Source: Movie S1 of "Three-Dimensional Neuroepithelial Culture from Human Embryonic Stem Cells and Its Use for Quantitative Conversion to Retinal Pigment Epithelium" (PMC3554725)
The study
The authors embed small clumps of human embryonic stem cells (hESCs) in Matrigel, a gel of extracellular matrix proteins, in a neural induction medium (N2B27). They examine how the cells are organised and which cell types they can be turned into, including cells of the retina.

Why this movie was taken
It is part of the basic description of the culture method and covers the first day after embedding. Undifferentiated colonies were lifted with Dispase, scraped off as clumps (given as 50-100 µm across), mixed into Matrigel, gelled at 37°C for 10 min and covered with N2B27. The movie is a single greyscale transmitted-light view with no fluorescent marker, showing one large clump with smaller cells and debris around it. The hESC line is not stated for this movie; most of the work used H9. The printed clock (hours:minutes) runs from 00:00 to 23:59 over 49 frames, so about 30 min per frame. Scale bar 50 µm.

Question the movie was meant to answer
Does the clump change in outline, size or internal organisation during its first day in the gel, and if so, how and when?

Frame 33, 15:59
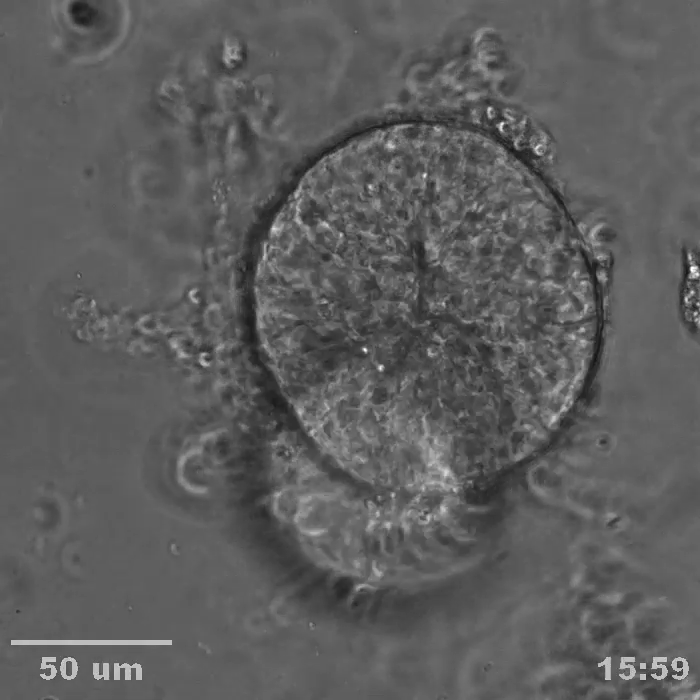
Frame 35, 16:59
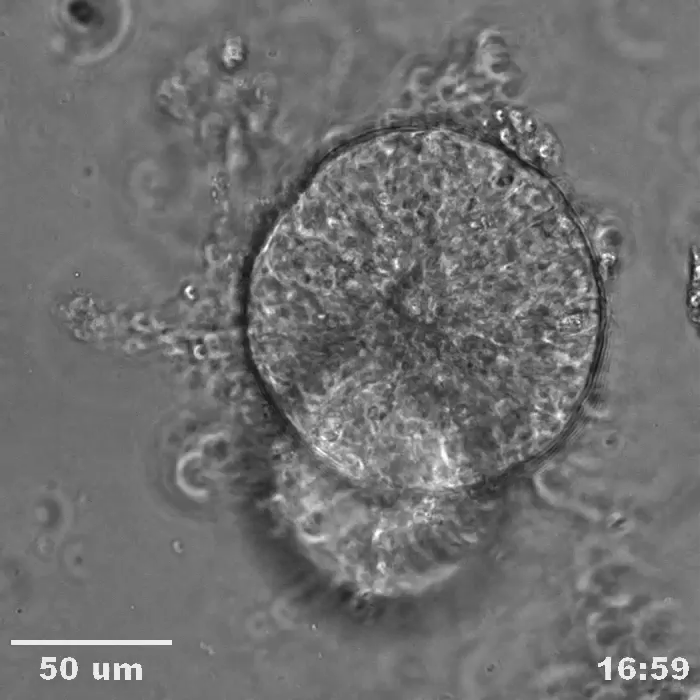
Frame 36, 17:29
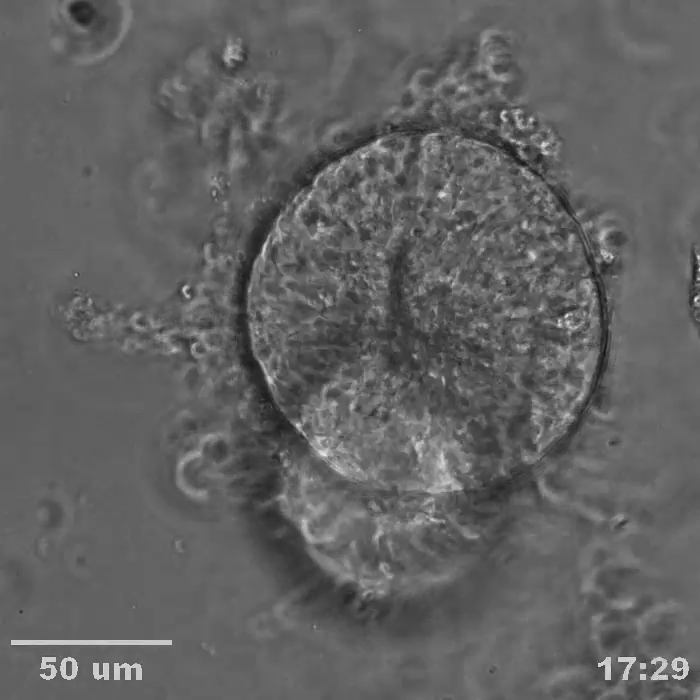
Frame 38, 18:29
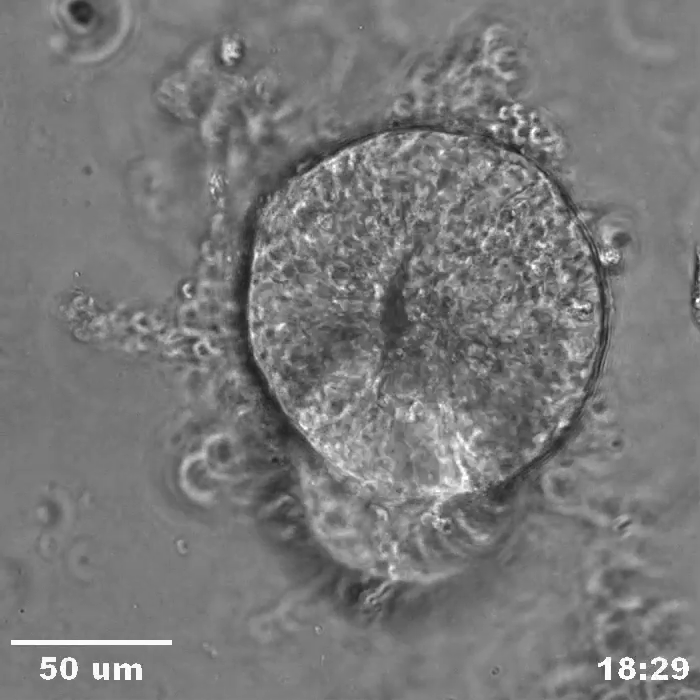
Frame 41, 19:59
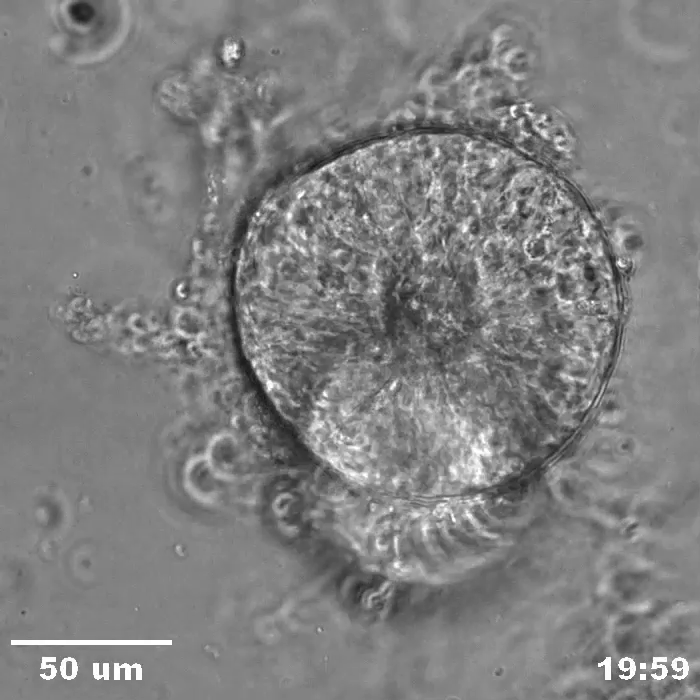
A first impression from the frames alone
The core seems to form beside the old seam, between two dark lines, instead of by the seam widening evenly. Seen: at 18:29 the dark wedge lies about 40% of the way across the clump. At 19:59 a dark strip is still at about that relative position, with mottled material extending from it toward the shoulder-cap side. By 21:00-21:29 a new crisp edge bounds that material about 64% of the way across. At 21:59 two dark patches about 25 µm apart flank streaked material. The core stays textured to the end. Inference: the seam may become one side of the core while a second apical face appears on the other side. The lumen could then be ring-, U- or disc-shaped, wrapping around a plug of cells or debris, or a flat slit that comes to be seen en face so that the texture is the apical cobblestone. Either differs from a simple slit inflating into a balloon. My notes treated the core as the opened seam. Positions are by eye in one plane, and focus shifts between frames.

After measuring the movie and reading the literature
Cavity appears to open lopsidedly from a slit
In one filmed clump of human stem cells, the dark central cavity widened first to one side of an earlier dark slit and then to the other as seen in a single optical plane, which a bent or branched slit, or a change of viewing depth, could explain.

First, what could not be tested: lumen shape in depth. There is one clump, one focal plane, no apical marker and no comparable second movie. Mechanism is therefore open.

What is seen supports much of the first reader's observation. With each frame scaled to the clump's edges, the old seam sits at 0.41-0.43 of the width in 6 of 6 frames from 17:29 to 19:59. A second edge on the opposite side is absent by a fair wall null in frames 29-38 (0 of 10) and present in 7 of 9 frames from 19:59 on, in rows 265-325. The two dark lines lie 26-28 um apart at 21:00-21:59, with mottled material between.

The order of widening is lopsided but temporary. Between about 18:00 and 21:00 the right side moves out in 3 of 5 row bands while the left is still in 4 of 5; afterwards the left moves out in 5 of 5 while the right barely moves. The core ends nearly central. The seam was bent or branched beforehand, by eye.

My preferred reading, at about 55%, is one bent or branched slit opening in three dimensions, its roof and floor giving the mottling. Core texture falls relative to wall as the core widens. In the paper's fixed Day 1 cysts, 3 of 4 have a readable apical marker: a slit, a bent shape and a triangle, with no clear inner ring.

Several results go against it or stay open. The two lower row bands do not show the first rightward move, and rows 290-340 pass the edge test in only 3 of 9 late frames. Debris sharpness rises 12-15% as the new edge appears, so focus change or rolling is a serious rival (25%), although the edge stays after sharpness returns. Whether the edge drifts or appears suddenly is unresolved. A cell plug is not excluded: 2 of 4 Day 1 cysts contain nuclear bodies inside, but persistence of core texture is barely above null.

The passages read in the source paper say only that an apical lumen forms within 24 h; its figures show the lumen shapes. The nearest paper opened shows irregular lumens becoming rounder with size in MDCK spheroids. What remains new is the order of widening in one plane of one clump. This is a new case of a known kind, of low interest until live z-stacks repeat it.

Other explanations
1) Focus change or rolling of the clump creates the apparent shift (about 0.25, raised from 0.18). For: abrupt seam changes in frames 29-35; width reads 352, 360, 365, 381, 369 px in frames 38-42; debris sharpness +12% and +15% from 38 to 41 (my first report wrongly said 5-10%). Against: sharpness returns near its earlier level from frame 44 while the right edge stays at 0.64-0.66 to the end (9 of 9 frames 41-49).
2) Ring or U lumen around a plug of living or dying cells (about 0.12). For: texture between two lines; nuclear bodies inside the nuclear ring in 2 of 4 Day 1 cysts (SSEA4 and SOX2 rows), though not shown to lie in the lumen; core texture persists slightly after 21:00 (0.325 vs wall 0.265, null 0.254 +/- 0.07). Against: persistence is barely above null and gone by lag 3; texture fades; no clear inner apical ring in 3 readable Day 1 cysts.
3) Two lumens fusing (about 0.05). For: known in MDCK, pancreatic and mouse epiblast spheres. Against: no separate closed cavity seen.
4) One straight slit separating evenly (about 0.03 as seen in this plane). Against: order of widening. For: the final core is nearly central.

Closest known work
Nearest: PMC8460836 (opened, passages): MDCK spheroids in Matrigel; small and intermediate lumens are irregular and become more spherical with size. Same: an irregular lumen rounding as it enlarges. Differs: canine kidney cells, 2 to tens of cells. Left as new: only the order of widening, in one plane of one hESC clump.
PMC12238380 (opened, passages): MDCK, pancreatic and mouse epiblast spheres; lumens fuse to one, by cell motion at negligible pressure in epiblasts. Differs: 1-16 starting cells, discrete lumens.
PMC12807866 (opened, passages): low pressure and fast proliferation give star-shaped or complex lumens; pancreas.
PMC4620584 (opened, passages): hPSC spheroids form ZO-1/PODXL-lined cavities by 48 h; no opening geometry in passages read.
PMC9353482 (opened, passages): hiPSC neuroepithelial cysts; elongated lumens after blebbistatin or Y27632 at a later stage.
PMC9852901 (opened, passages): same hESC cyst method; cystic by day 1; no opening route in passages read.
PMC11323070 (human epiblast lumen expansion): not available, known only from a reference list.

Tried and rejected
Circle fit of the outline failed in frames 47-49, replaced by row-wise edges. First scale-bar estimate (104 px) wrong, remeasured 161 px. The first step test compared a window maximum with a pointwise null, which was too lenient; replaced by a max-in-window null, under which passes begin at frame 41 in the main band. The claim of a measured gradual rightward drift was withdrawn. Thresholded core area gave no clean two-part split. Texture persistence looked strong in one box and shrank to near null over many boxes. Brightness steps between frames handled by normalising.

